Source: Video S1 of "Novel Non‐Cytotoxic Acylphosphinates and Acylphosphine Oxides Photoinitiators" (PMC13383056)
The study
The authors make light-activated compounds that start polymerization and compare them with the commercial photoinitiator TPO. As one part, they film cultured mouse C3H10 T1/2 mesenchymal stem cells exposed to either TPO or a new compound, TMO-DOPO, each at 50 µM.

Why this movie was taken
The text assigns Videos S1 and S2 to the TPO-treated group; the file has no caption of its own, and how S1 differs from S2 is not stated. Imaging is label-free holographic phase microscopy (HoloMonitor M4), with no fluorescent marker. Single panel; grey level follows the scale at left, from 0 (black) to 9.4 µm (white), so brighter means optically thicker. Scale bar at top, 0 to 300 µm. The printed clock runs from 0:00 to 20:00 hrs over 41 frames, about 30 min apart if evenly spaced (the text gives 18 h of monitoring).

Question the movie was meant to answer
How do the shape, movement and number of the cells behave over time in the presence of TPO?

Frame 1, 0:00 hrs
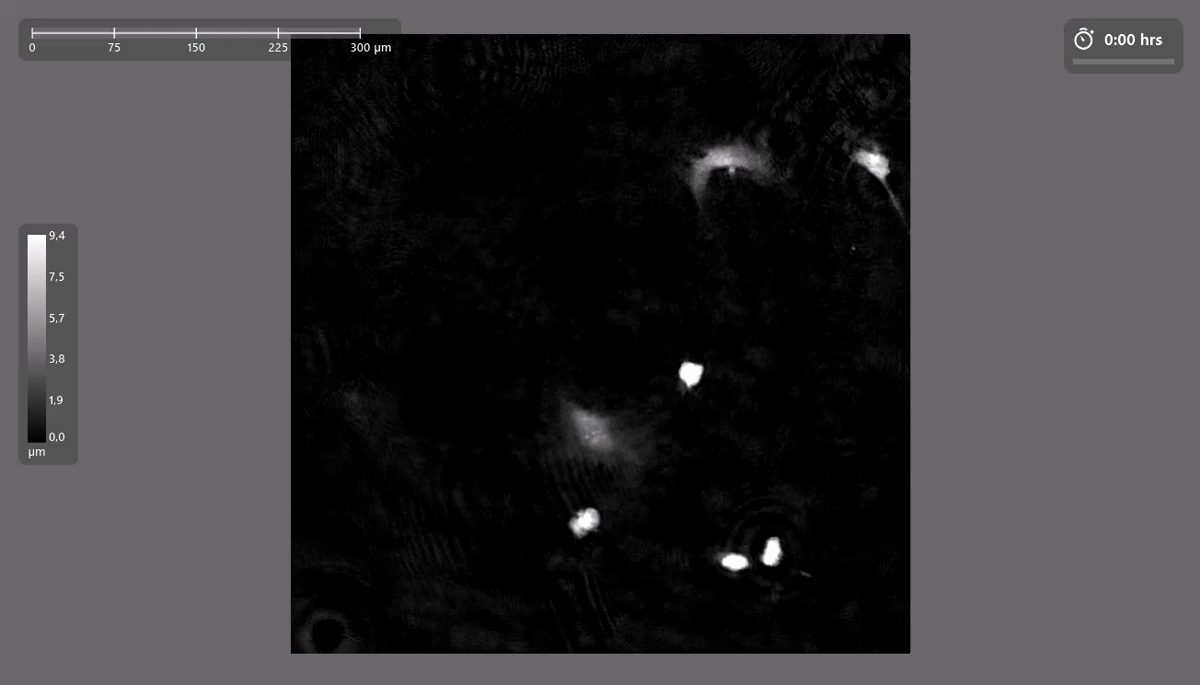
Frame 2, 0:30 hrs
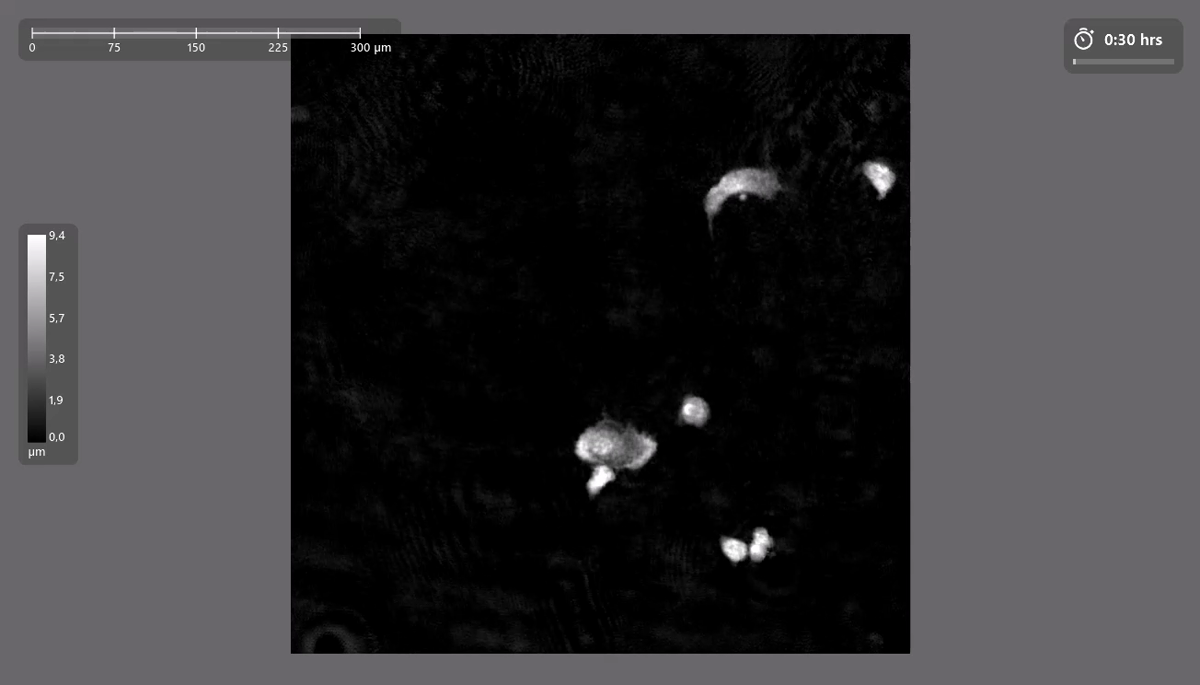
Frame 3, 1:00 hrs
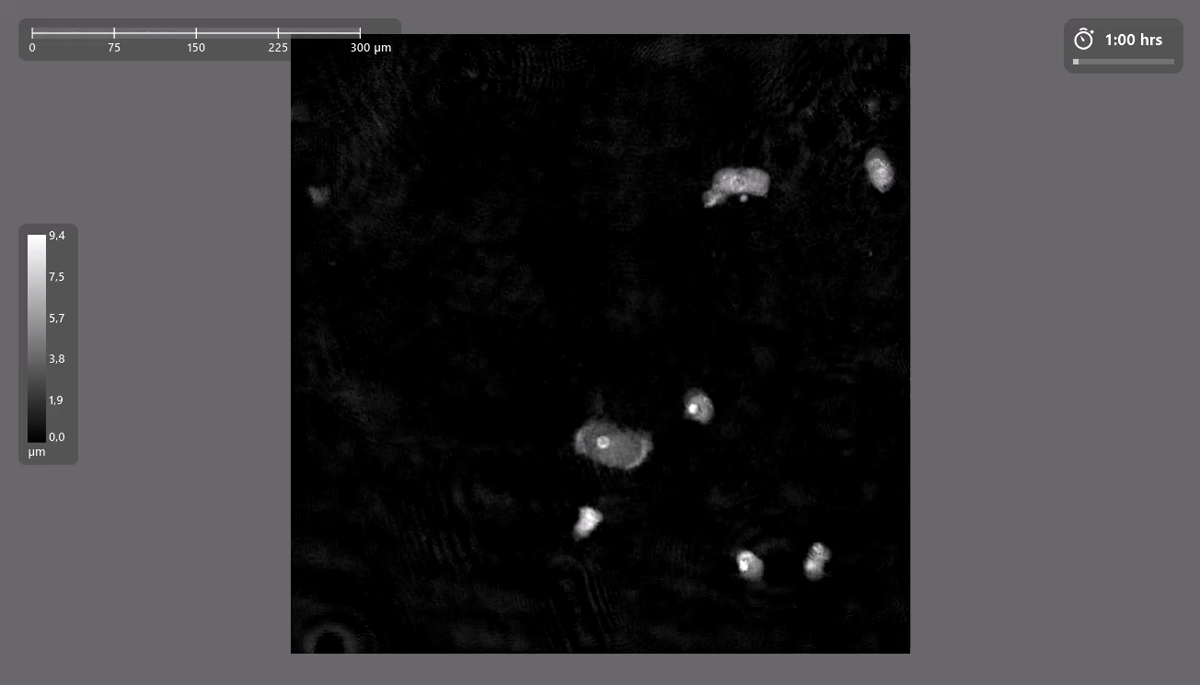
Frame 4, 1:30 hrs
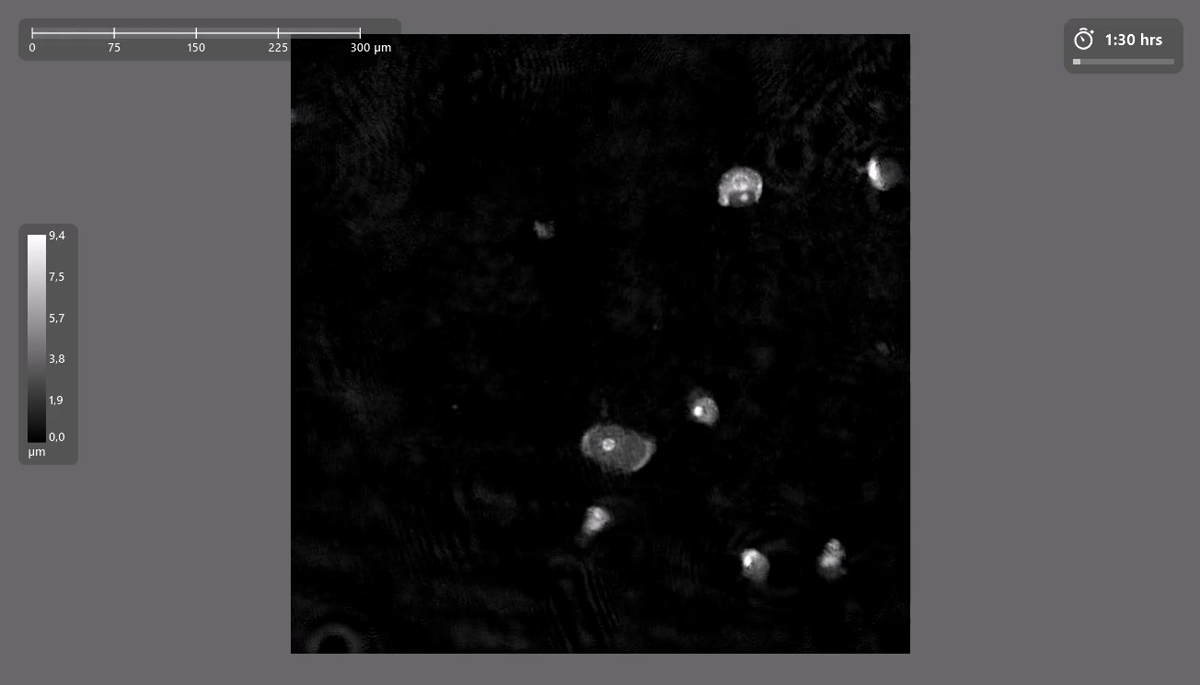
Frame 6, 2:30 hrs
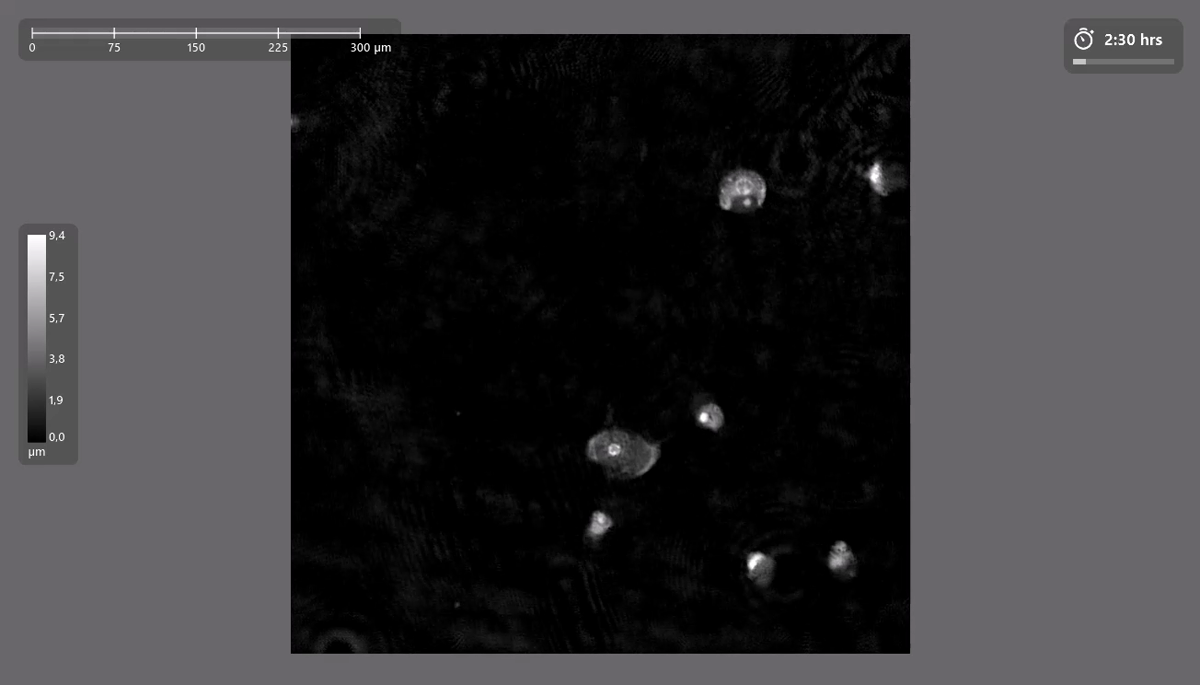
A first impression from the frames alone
Optical loss is staggered between cells: the compact cell dims while its spread neighbours become denser. Seen: from 0:00 to 0:30 the solitary cell falls from the top of the thickness scale to mid-grey. Over the same half hour the flattest and crescent cells become brighter and sharper. The flattest cell then fades by 1:00, and the crescent cell rounds and gains a dim lobe by 1:30. Inference: opposite changes in one interval cannot come from a uniform change of scale or baseline, so the cells may fail one after another. A rounded cell may already have used up its cortical or volume reserve, while a spread cell may first contract and then leak. The notes treat the loss as roughly shared and do not use this contrast. Caveats: the 0:00 value is clipped at 9.4 µm, thin lamellae may lie below black, and this rests on very few cells.

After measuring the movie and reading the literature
Spread cells contract as some compact cells dim
In the first half hour under the photoinitiator TPO, all 6 spread cells seen in two movies pulled in and became optically thicker while most cells that were already compact became thinner; nearly all then lost signal, but whether compact cells fail first differs between the two movies.

What cannot be tested comes first. Medium was replaced just before filming, no frame shows the cells before TPO, and no dye reports their membranes. The cause of the optical loss is therefore inferred throughout.

The first reader's sighting is real. From 0:00 to 0:30 the solitary compact cell falls off the top of the thickness scale (253 clipped pixels to 20) while the flattest and crescent cells thicken (90th percentile 2.8 to 6.7 µm and 4.0 to 6.1 µm). The flat cell fades by 1:00 and the crescent rounds and gains a dim lobe by 1:30. Across both TPO movies, 6 of 6 spread cells shrink and thicken in that interval, while 3 of 4 compact cells in the main movie and 2 of 2 pairs in S2 thin; a spindle cell thins and a round one does not change. Matched objects in S4 (n = 8) and one compact cell in S3, both under the comparison compound, show no such change.

'Denser' needs care. The crescent's summed thickness barely changes (-1 to +9 %), so it contracts. The flat cell's gain falls from +59 to +20 % as the floor is lowered, so much of it is thin lamella becoming visible. The solitary cell's summed loss is at least 8 % as it widens. Then nearly all cells fall together: 7 of 7 in the main movie between 0:30 and 1:00 at two floors, 6 of 7 at the lowest.

Do compact cells fail first? The movies disagree. In S2, unclipped, two pairs reach half-loss at 0.47 and 0.65 h and three spread cells at 0.78 to 1.18 h, but the spindle cell is earliest at 0.36 h. In the main movie four compact cells average 1.08 h and three spread cells 0.86 h, the opposite order. Capping S2 like the main movie delays its pairs by only 0.06 to 0.11 h, so clipping probably does not explain this. Starting area predicts timing in neither (rho -0.04; 0.71, p = 0.11).

The safest reading is contraction followed by optical loss, seen in the 6 spread cells, with cells somewhat out of step. That compact cells had already contracted is plausible but unseen. The idea that they had spent a reserve is unsupported.

The paper reports rounding, detachment and pooled area against thickness, without per-cell timing. Rounding, mass loss and asynchronous death are known from phase imaging of other cells. This is a new case of a known kind.

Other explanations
1. DISPLAY LIMITS ONLY. The black floor inflates the flat cell's gain and white clipping hides early loss in tall cells (capping S2 at 9.4 µm turns -31 into -27 % and -21 into -8 %). Against as sole cause: unclipped S2 shows opposite changes in thickness itself (95th percentile 11.5 to 7.1 µm in a pair, 5.8 to 9.7 µm in the oval cell). About 0.15 as sole cause for the main movie; it certainly contributes to the sums.
2. NO ORDER AT ALL: each cell loses signal at its own time unrelated to shape, and spread cells merely contract first because they are spread. Fits the main movie (rho = -0.04; compact cells not earlier). Against: S2 trend. About 0.25; this is the main alternative.
3. COMPACT CELLS ARE MORE VULNERABLE (reserve spent). Fits the S2 pairs; against: 4 main compact cells not earlier, S2 spindle earliest, S2 round cell unchanged. About 0.08.
4. FOCUS CHANGE brightening flat and dimming tall cells. Against: ring radius and background constant (gross defocus only), outlines truly retract, repeats in S2, absent in S3 and S4. The flat cell does look soft at 0:00. About 0.05.
5. MITOTIC OR JUST-DIVIDED CELLS RE-SPREADING. S2 compact cells are pairs and widen 26-32 % as height falls, and the main compact cell widens too. Against: none re-spreads later, and pair signal more than halves by 1:30. About 0.1 as a contributor to the first interval, not exclusive of the others.

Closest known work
Nearest: PMC6994697 (opened), phase imaging of apoptosis and lytic death: falling dry mass and density track propidium iodide and caspase signals; one type shows falling area, gradual rounding and detachment, lytic death shows swelling and rupture. Same: contraction or rounding and mass loss in single cells. Differs: cancer/prostate lines, other drugs, dyes used. Left as new: only the TPO/C3H10 T1/2 case and the opposed changes of neighbours in one half hour.
PMC8413278 (opened), holographic apoptosis versus necroptosis: optical height rises in the first and falls in the second, attributed to pores; death induction 'affects each cell at different time points'. Differs: classification, other cells and inducers.
PMC3269420 (opened), neurons under glutamate: irreversible phase drop in three of four cells shown, recovery in the fourth, trypan blue check. Differs: neurons, minutes.
PMC8821584 (opened), phase-based viability of HeLa cells: averages of area and dry mass.
PMC13665242 (opened, a check, one passage returned), TPO leachate review: that passage concerns signalling evidence; no single-cell imaging in it.
PMC10165398 (search result only): dynamics of rounding on detachment.

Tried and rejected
A clipped-Gaussian fit to recover hidden thickness gave peaks at its bound (22 µm) and was not used. Frame 2 of the flat cell first merged with the cell below it and was re-split by seeded watershed; the split between those two cells is approximate. Starting mean thickness did not predict the 0:00-0:30 change (rho = -0.49, p = 0.33 in S2; -0.25, p = 0.59 in main). My first version said clipping weakened the main movie as a refutation; the capping test shows a delay of only 0.06-0.11 h, so that was withdrawn. S2 colour was inverted through its own bar, with limits set by eye and large residuals at edges (median 6.7, 90th percentile 47), so small percentages there are unreliable. S2 values exclude anything under 1.3 µm.

